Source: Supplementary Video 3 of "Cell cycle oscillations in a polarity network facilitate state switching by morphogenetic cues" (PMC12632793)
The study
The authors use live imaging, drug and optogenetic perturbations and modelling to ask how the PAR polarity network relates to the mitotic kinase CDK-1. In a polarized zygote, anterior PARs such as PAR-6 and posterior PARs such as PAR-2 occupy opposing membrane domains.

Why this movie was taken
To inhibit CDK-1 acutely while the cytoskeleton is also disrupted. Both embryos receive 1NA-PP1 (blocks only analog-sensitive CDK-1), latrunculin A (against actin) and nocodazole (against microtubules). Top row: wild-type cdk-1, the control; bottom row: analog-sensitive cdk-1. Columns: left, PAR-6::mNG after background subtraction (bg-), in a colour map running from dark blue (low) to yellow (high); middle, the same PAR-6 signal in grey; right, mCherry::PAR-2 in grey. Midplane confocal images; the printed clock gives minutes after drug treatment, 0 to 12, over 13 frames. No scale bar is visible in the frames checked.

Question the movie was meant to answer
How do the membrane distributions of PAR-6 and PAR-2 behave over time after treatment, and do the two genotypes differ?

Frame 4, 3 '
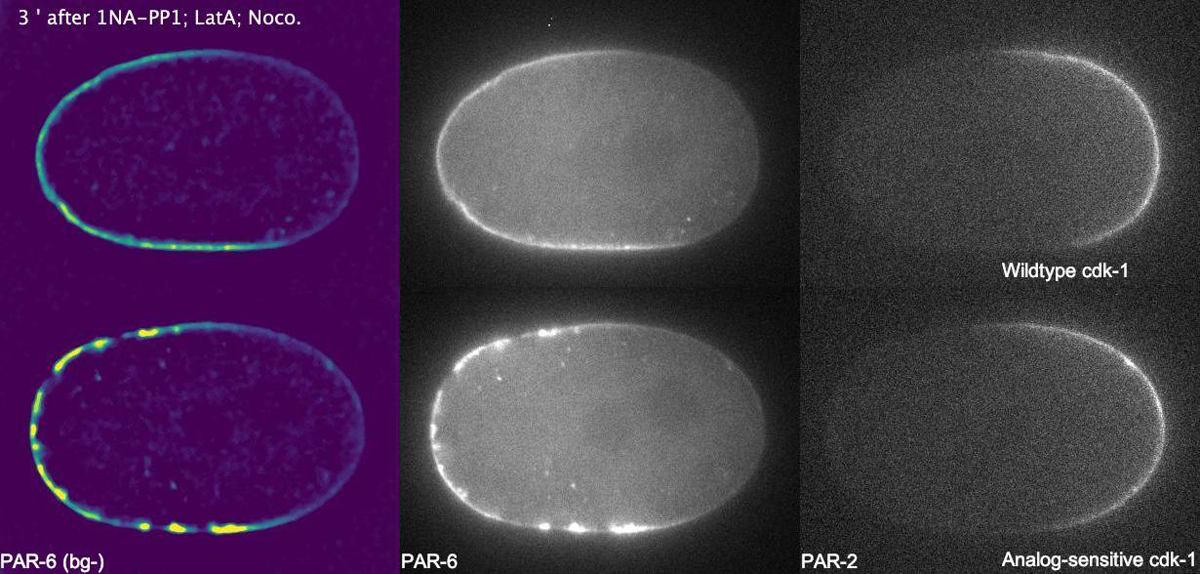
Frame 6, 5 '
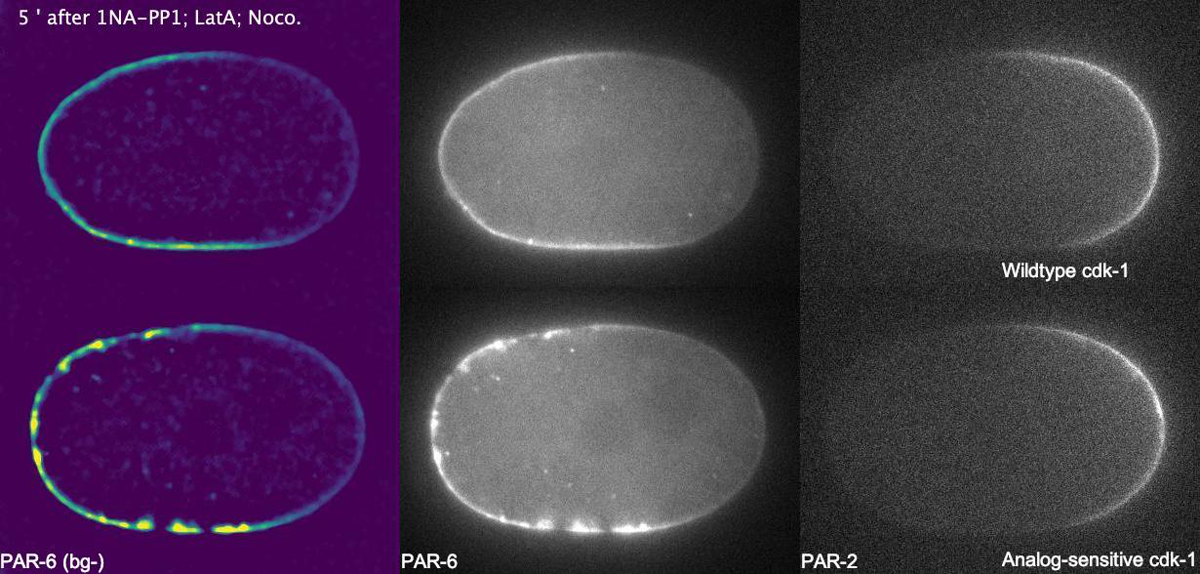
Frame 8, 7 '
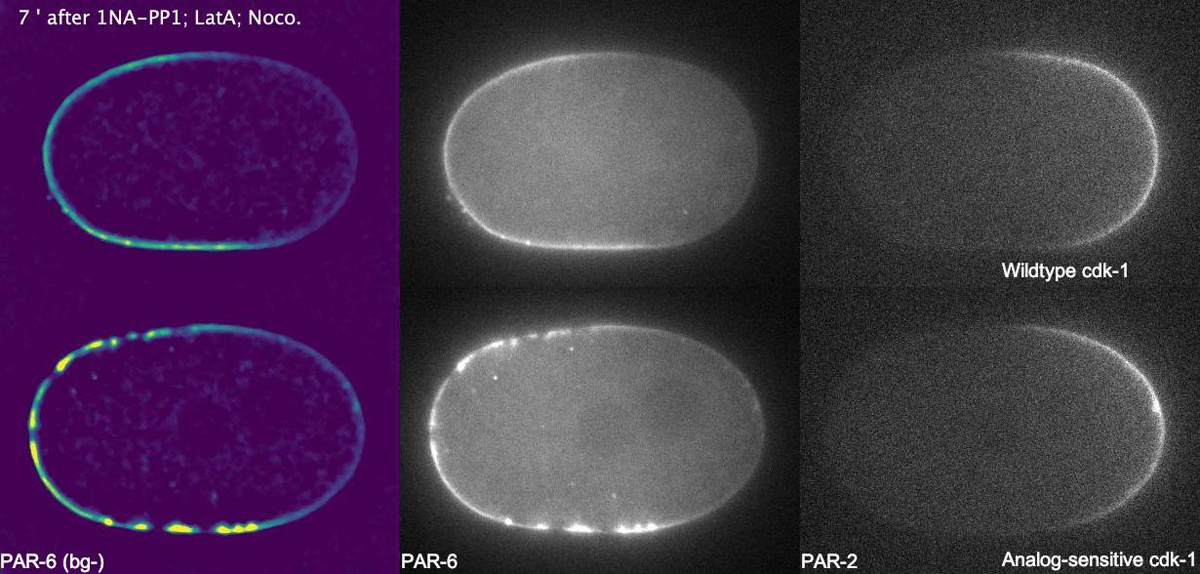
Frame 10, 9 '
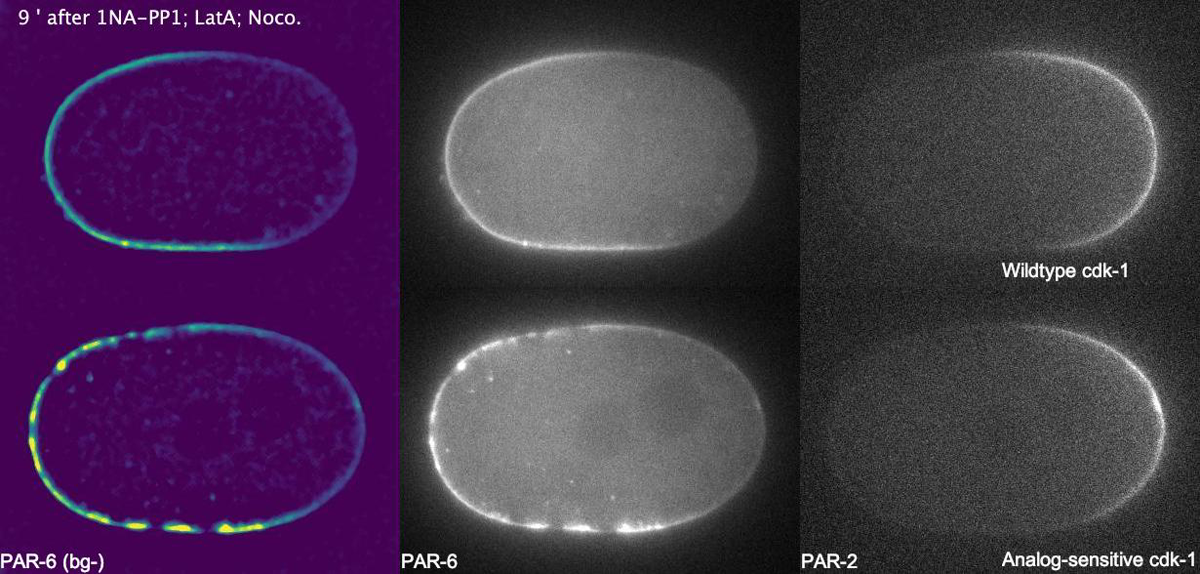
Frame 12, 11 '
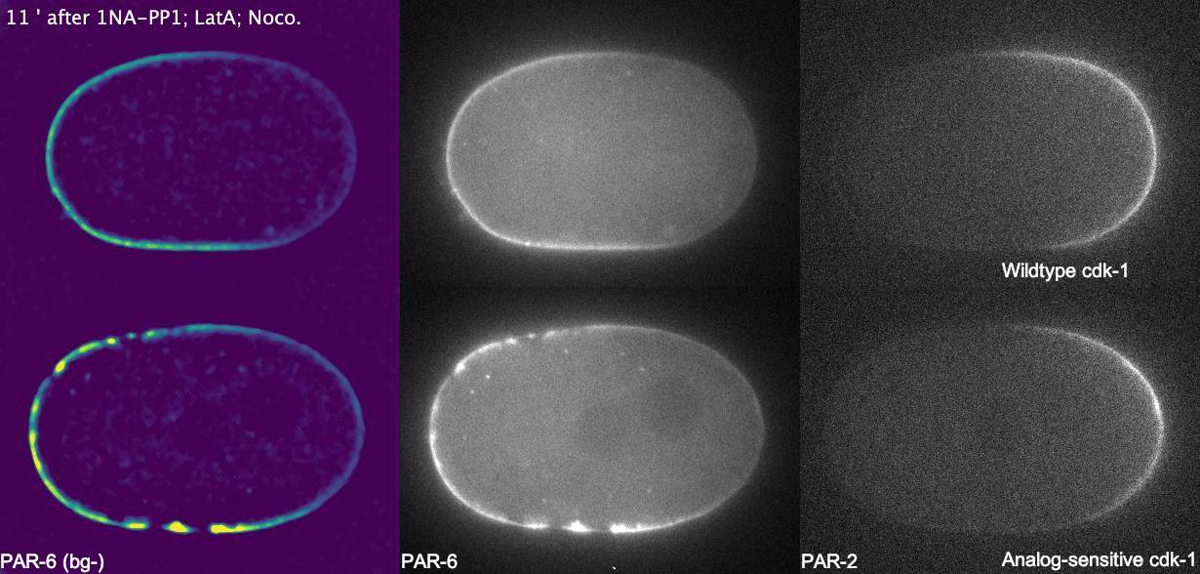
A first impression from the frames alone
Clustered PAR-6 stays in the anterior while the PAR-6 that advances posteriorly is thin and diffuse. Frames: the PAR-2 cap shrinks from about 44% to 30% of the outline (rough estimates from the notes) while a thin, unclustered PAR-6 layer appears on the vacated membrane. The bright assemblies do not move into it, and the control's cap does not shrink. Established: diffuse CDC-42-bound PAR-6 is linked to active PKC-3, and clusters to inactive PKC-3; PAR-1 and CHIN-1 normally exclude anterior PARs from the posterior. Inference: loss of CDK-1 activity may split PAR-6 into a trapped pool and an invading pool, with the invading pool moving the boundary. It is unexpected that the boundary shifts outward while much PAR-6 is being gathered into clusters.

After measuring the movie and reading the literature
Clumped PAR-6 stays put; smooth PAR-6 spreads backward
In one worm zygote with the kinase CDK-1 blocked and its cytoskeleton disrupted, the polarity protein PAR-6 sat in fixed clumps at the front while a mostly smooth PAR-6 layer spread toward the back and the opposing PAR-2 patch shrank; the spread is the authors' own result, and the contrast in texture awaits replicates.

A worm zygote is polarized by front proteins, including PAR-6, and rear proteins, including PAR-2. The first reader saw PAR-6 clumps stay in front while thin smooth PAR-6 advances and the PAR-2 cap shrinks. What follows rests on one CDK-1-inhibited embryo and one control. The proteins that would identify the PAR-6 pools, PAR-3, CDC-42 and PKC-3, are not imaged, so cause and identity are untested.

The outline of the observation holds. The PAR-2 arc widens slightly to 44.5% of the outline at 2 minutes and falls to 30% at 12; the control's does not shrink. PAR-6 rises on both flanks as PAR-2 falls, and a narrow raw-signal peak grows at the pole, which blur or drift would not give. From 4 minutes on, six or seven of seven anterior clumps keep their positions.

Several measurements cut against the wording. The flank layer approaches the control's anterior level, so it is not thin. It is mostly but not wholly smooth: a peak persists on its outer rim and a spot forms inside the cap, on a PAR-2 hot spot. PAR-6 also overlaps PAR-2 rather than only replacing it. And the anterior gaps are poorer in PAR-6 than the flanks in six of seven cases at 12 minutes, but only about half of cases earlier.

The invasion is the authors' own result: CDK-1 loss takes PAR-1 and CHIN-1 off the membrane and PAR-6 enters. Their supplement plots both profiles under these drugs and marks the boundary shift, with a PAR-2 retreat that looks smaller than here. This embryo's endpoints are in Fig. 2c, patches included. I found no discussion of the clumps.

Two printed panels bear on the proposed paradox. A PLK-1-inhibited embryo under the same cytoskeletal drugs has bright, uneven anterior PAR-6 but no invasion. A CDK-1-inhibited embryo without those drugs shows invasion but no comparable clumps. One embryo each, these suggest clumping and invasion are separable, and that the clumps may need the cytoskeletal drugs as well as low CDK-1. Since PLK-1 normally disperses PAR-3 clusters at mitosis, blocked mitotic entry is a plausible but unproven cause.

The nearest known work separates clustered, PAR-3-bound PAR-6 from diffuse, CDC-42-bound PAR-6. Seeing both side by side under CDK-1 block is a new case of that, in one embryo. A single pool that clusters where PAR-3 is abundant remains a serious rival.

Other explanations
1. Out-of-focus light, drift or gain. Against: a narrow raw-grey rim peak grows in the analog-sensitive embryo only; mean cytoplasm falls slightly, 131 to 122. About 5%.
2. One PAR-6 pool that clusters wherever PAR-3 is abundant; no separate invader. For: clumps lie in the original PAR-6 domain, and a peak does form at the rim of the vacated arc. Against: flank PAR-6 is mostly smooth near control-anterior levels. About 35%; not separable without PAR-3.
3. PAR-2 gathers toward its own polar hot spot and PAR-6 fills in. For: the PAR-2 spot precedes the PAR-6 spot. Against: PAR-6 rises in the core where PAR-2 stays high. About 10%.
4. Cytoskeletal drugs alone. Against: the control gets smoother and its cap grows. But drugs combined with low CDK-1 may be needed for the clumps. Alone, about 5%.
5. The 0.47 spot as a membrane fold or bleed-through: not excluded, being in both channels.

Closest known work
PMC5563072 (opened by passages), nearest: PAR-3-dependent clustered and CDC-42-dependent diffuse PAR-6/PKC-3; PKC-3 reaches further posterior than PAR-3 and overlaps PAR-2 when PKC-3 is inhibited. Same: two kinds of PAR-6 with different reach. Differs: PKC-3 inhibited, not CDK-1. Left as new: seeing clumped anterior and smooth invading PAR-6 side by side under CDK-1 and cytoskeletal block, in one embryo.
PMC12632793 (opened; checks and figures): same embryo; invasion, boundary shift and mechanism are theirs.
PMC13170641 (opened by passages): published version, same statement.
PMC7859328 (opened by passages; review): PLK-1 disperses PAR-3 clusters, which persist in plk-1 mutants. No CDK-1 inhibition in the passages read.
PMC4319824 (opened by passages): CDK-1 with B-type cyclins maintains PAR-6 levels; no texture split found there.
PMC11383301 (abstract only): PAR-3 oligomers can hold asymmetry without mutual antagonism.

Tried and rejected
Out-of-focus light, bleaching and drift as the source of posterior PAR-6 (radial fits). Clumps carried posteriorly (6-7 of 7 peaks stay within 1% of the outline from 4'). Repeated frames (no identical pairs). Threshold artefact in the cap (thresholds 20, 30, 40 and half-maximum agree). My earlier statement that the belt exceeds the gaps roughly fivefold used the ten lowest positions and is withdrawn in favour of counting troughs one by one. Fits that hit the width bound (analog-sensitive core at 0' and 3', control core at 0') were not used. The bg- panel is a difference of Gaussians made for display that deepens gaps beside clumps, so gaps were compared in grey. The colour map saturates in up to 13% of anterior bins, so clump brightness is a lower bound.

